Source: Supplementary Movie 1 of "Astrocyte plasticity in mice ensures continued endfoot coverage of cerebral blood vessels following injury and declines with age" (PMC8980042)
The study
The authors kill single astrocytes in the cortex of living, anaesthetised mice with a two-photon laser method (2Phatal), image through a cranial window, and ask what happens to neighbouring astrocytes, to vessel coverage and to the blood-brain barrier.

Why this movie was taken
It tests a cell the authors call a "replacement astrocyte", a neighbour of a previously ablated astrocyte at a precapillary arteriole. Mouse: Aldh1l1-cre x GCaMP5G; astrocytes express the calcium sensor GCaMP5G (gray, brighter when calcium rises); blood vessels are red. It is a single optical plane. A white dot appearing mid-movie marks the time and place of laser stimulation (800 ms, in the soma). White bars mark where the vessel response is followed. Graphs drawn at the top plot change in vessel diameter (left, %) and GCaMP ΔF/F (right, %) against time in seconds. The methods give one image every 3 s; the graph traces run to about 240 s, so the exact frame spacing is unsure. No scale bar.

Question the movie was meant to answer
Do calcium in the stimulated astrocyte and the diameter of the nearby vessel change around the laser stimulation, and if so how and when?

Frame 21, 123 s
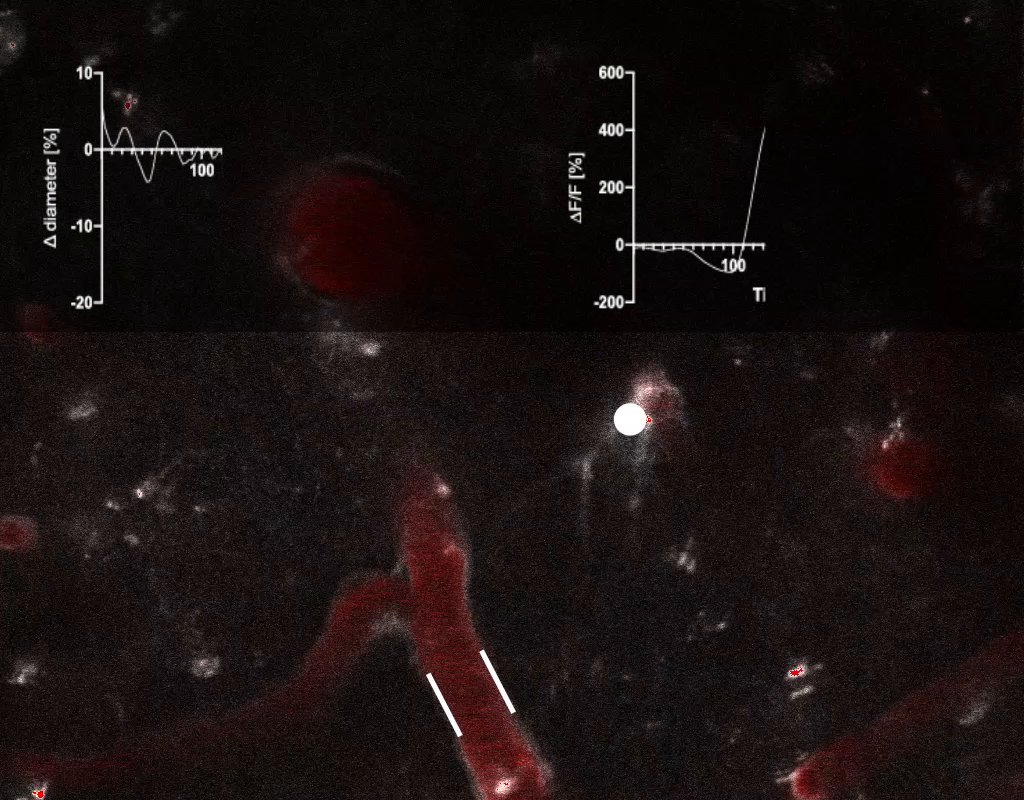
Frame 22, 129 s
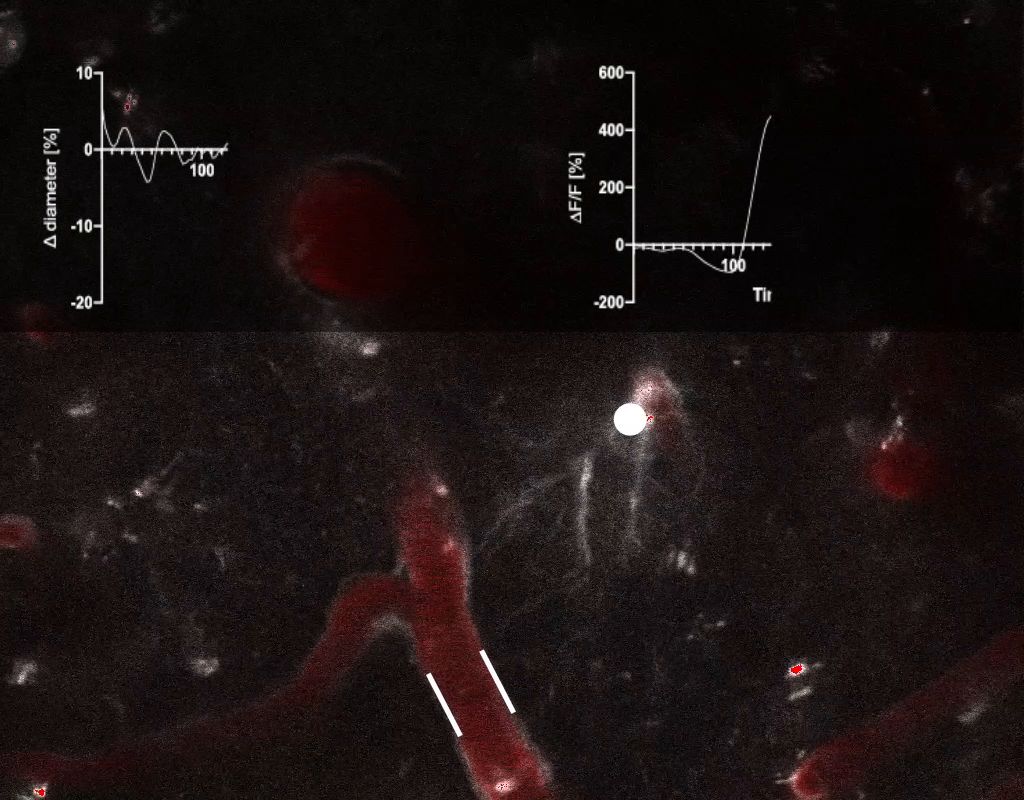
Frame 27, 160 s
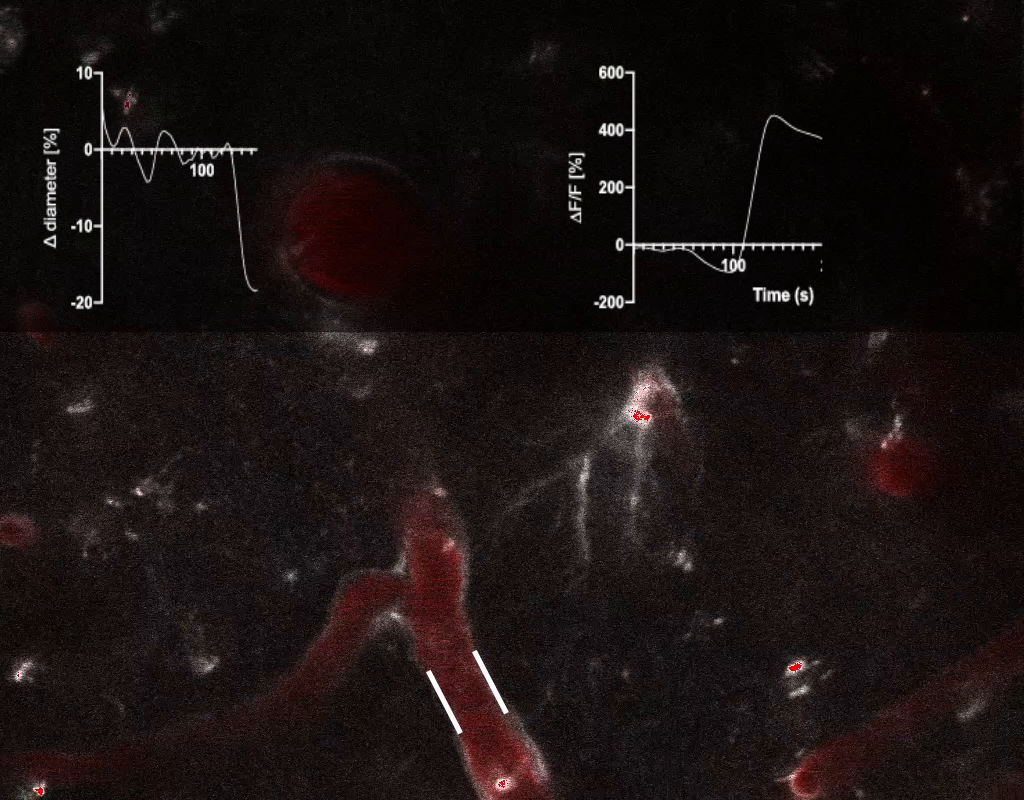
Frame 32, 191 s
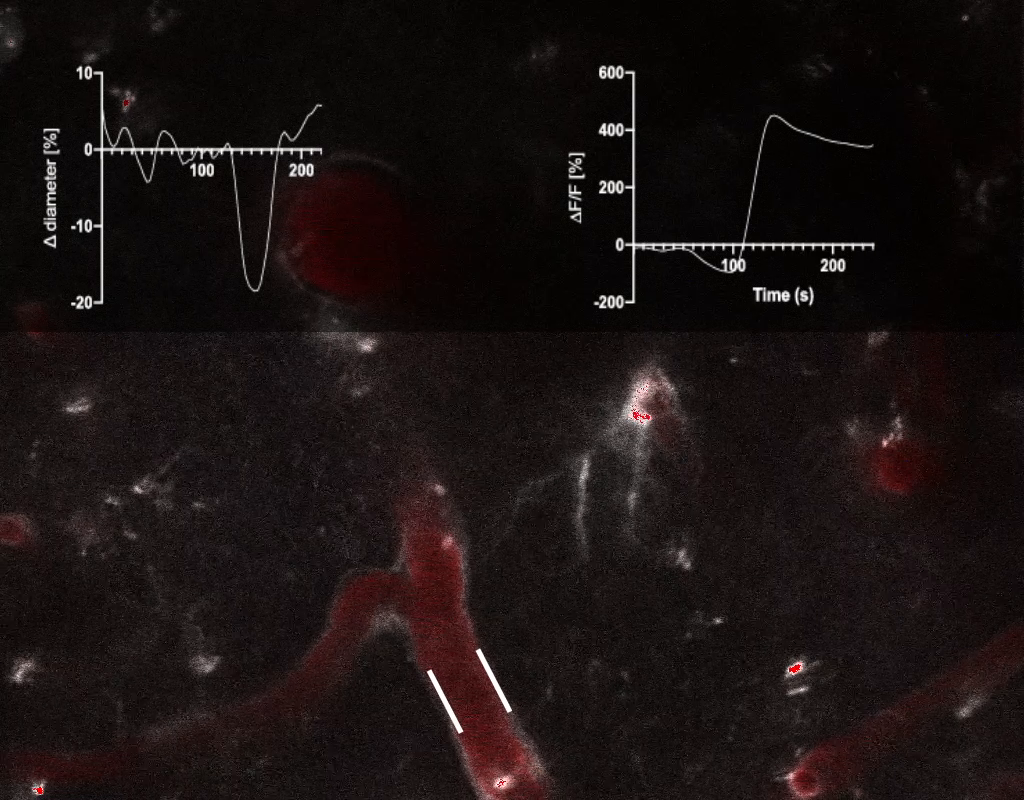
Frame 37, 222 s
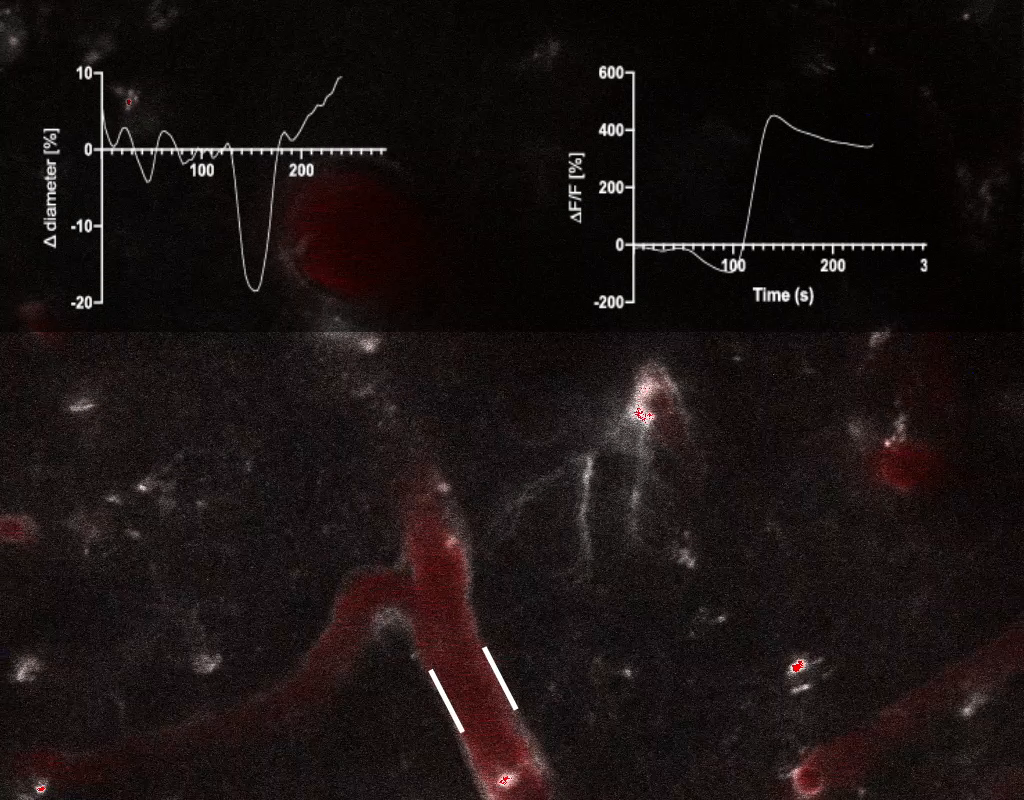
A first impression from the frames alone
Endfoot calcium spreads along the arteriole beyond the contact of the stimulated astrocyte. Seen in frames: the lining first brightens slightly where the thin branch meets the wall (129 s), then at the branch point and on the far side of the segment (about 142-160 s), while a separate vessel stays dim. Inference: coupled endfeet may relay calcium, a diffusible signal may recruit them, or the narrowing may trigger them mechanically. The later sites brighten together with the narrowing, so direction is open. This would matter for whether a replacement astrocyte joins the endfoot network of its neighbours.

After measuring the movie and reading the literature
Astrocyte lining of artery brightens after laser hit
In one film, after a laser hit on one astrocyte, the astrocyte lining of the nearby small artery brightened for some seconds at most places measured, around the time the artery narrowed, but the film cannot show that a signal travelled from cell to cell.

When a laser raises calcium in one astrocyte beside a small artery, does the astrocyte lining of the artery respond beyond that cell's contact? In this one movie it probably does, but spread from cell to cell is not shown.

The stimulated processes brighten by about 150% at frame 22. Over frames 24-28 the lining is brighter at five of six chosen sites than at least 95% of 150 noise-matched sham lines. By the stricter noise-scaled score it is four of six; the branch point and lower left wall fail. The lower right wall reaches half its rise at frame 26.7, later than the contact at 25.2. That supports a delay at one distant site. It does not give a direction for the rest: the other intervals largely overlap.

The key issue is timing against narrowing. The lumen begins to shrink at frame 24 and is halfway at frame 25.9. The lower right wall rises after that and follows diameter closely, so narrowing may drive it. The contact wall at frame 22 (1.21) and the opposite wall at frame 23 (1.40) look earlier, but the contact had 1.20 at frame 5, and isolated spots scatter as far in single frames. Glow from the lit cell may also leak into the contact wall. I therefore do not claim that the lining leads the narrowing.

Other results go against a simple reading. A first measure, cut off near the right wall, gave -7% at the lower right. A one-frame jump at frame 25 suggests movement or focus change. Lumen red falls, and the lower right stays 29% high at the end. The separate vessel has too little lining to be a control, and other vessels rise 7-16%. In favour of calcium, the integrated lower right signal rises by up to 67% while its lumen changes by 1-3%.

The stimulated cell sends many fine branches to this artery, so the lit lining may be its own. ATP from a dying cell is conceded by the authors. Relay between endfeet is plausible, since they are coupled, and constriction-evoked endfoot calcium has been proposed. The original-astrocyte movie does not repeat the effect: 0 of 1, though only 15 distinct images.

I found no lining measurement in the paper's text, Fig. 2 or the supplements read. What remains new is narrow: a lining response around one replacement astrocyte. The authors' five replacement and five negative-control recordings could test it.

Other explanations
Not exclusive. 1) Constriction-evoked endfoot calcium, about 0.35: for, lower right follows diameter at zero to one frame lag (r 0.93-0.95) and its half-rise comes after the narrowing; against, the opposite wall is at 1.40 at f23 before measurable narrowing, but that is a single-frame value within spot scatter. 
2) Stimulated cell's own processes, about 0.35: for, Fig. 2a shows many fine branches to the artery; against, the lower right wall lies about 185 px from the contact, beyond visible branches in this plane. 
3) Focus or drift, tissue movement and scattered glow, about 0.3: for, f25 jump, falling lumen red, late residual rise; against, transient shape and matched shams. 
4) ATP from a damaged cell, about 0.25: for, authors concede this and could not repeat the stimulation; against, far neuropil only +2 to +7% and most spots flat. 
5) Gap-junction relay, about 0.2: structurally plausible, no direct evidence here.

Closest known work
Nearest opened: PMC4354411, a review stating that astrocyte calcium reaches endfeet and is coordinated among astrocytes by gap junctions or ATP. Same idea; it does not deal with replacement astrocytes. It also cites endfoot IP3 uncaging that did not spread back to the cell body.
PMC7566700 (opened): endfoot calcium with seizure constriction, and the proposal that constriction itself raises endfoot calcium; same rival, other trigger.
PMC4313713 (opened): endfeet rich in Cx43/Cx30 forming perivascular networks; structure only.
PMC5640625 (abstract only): calcium waves in cultured astrocytes by gap junction and ATP.
PMC6362239 (abstract only): endfeet re-cover vessels after laser removal.
Left as new: only the lining response around one stimulated replacement astrocyte in vivo. Ten searches of open papers; older slice and in vivo uncaging papers were not found there and were not read.

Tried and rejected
Fixed regions and difference images: mixed with drift and wall displacement. Edge-tracked profiles: cut off near the right wall, so right-side values (contact 0%, lower right -7%) are doubtful; listed as contrary, not rerun. Unmatched shams: too noisy; replaced by matched shams, which test f24-28 amplitude, not order. My earlier claim that the lining leads the narrowing was withdrawn: it rested on single frames within spot scatter. The lower-right vessel was dropped as a control because it has hardly any lining signal. No wave speed given: frame spacing, cell borders and endpoints are uncertain. Plotted ΔF/F not used for timing: it climbs before the dot appears. Lining under the white bars cannot be read.

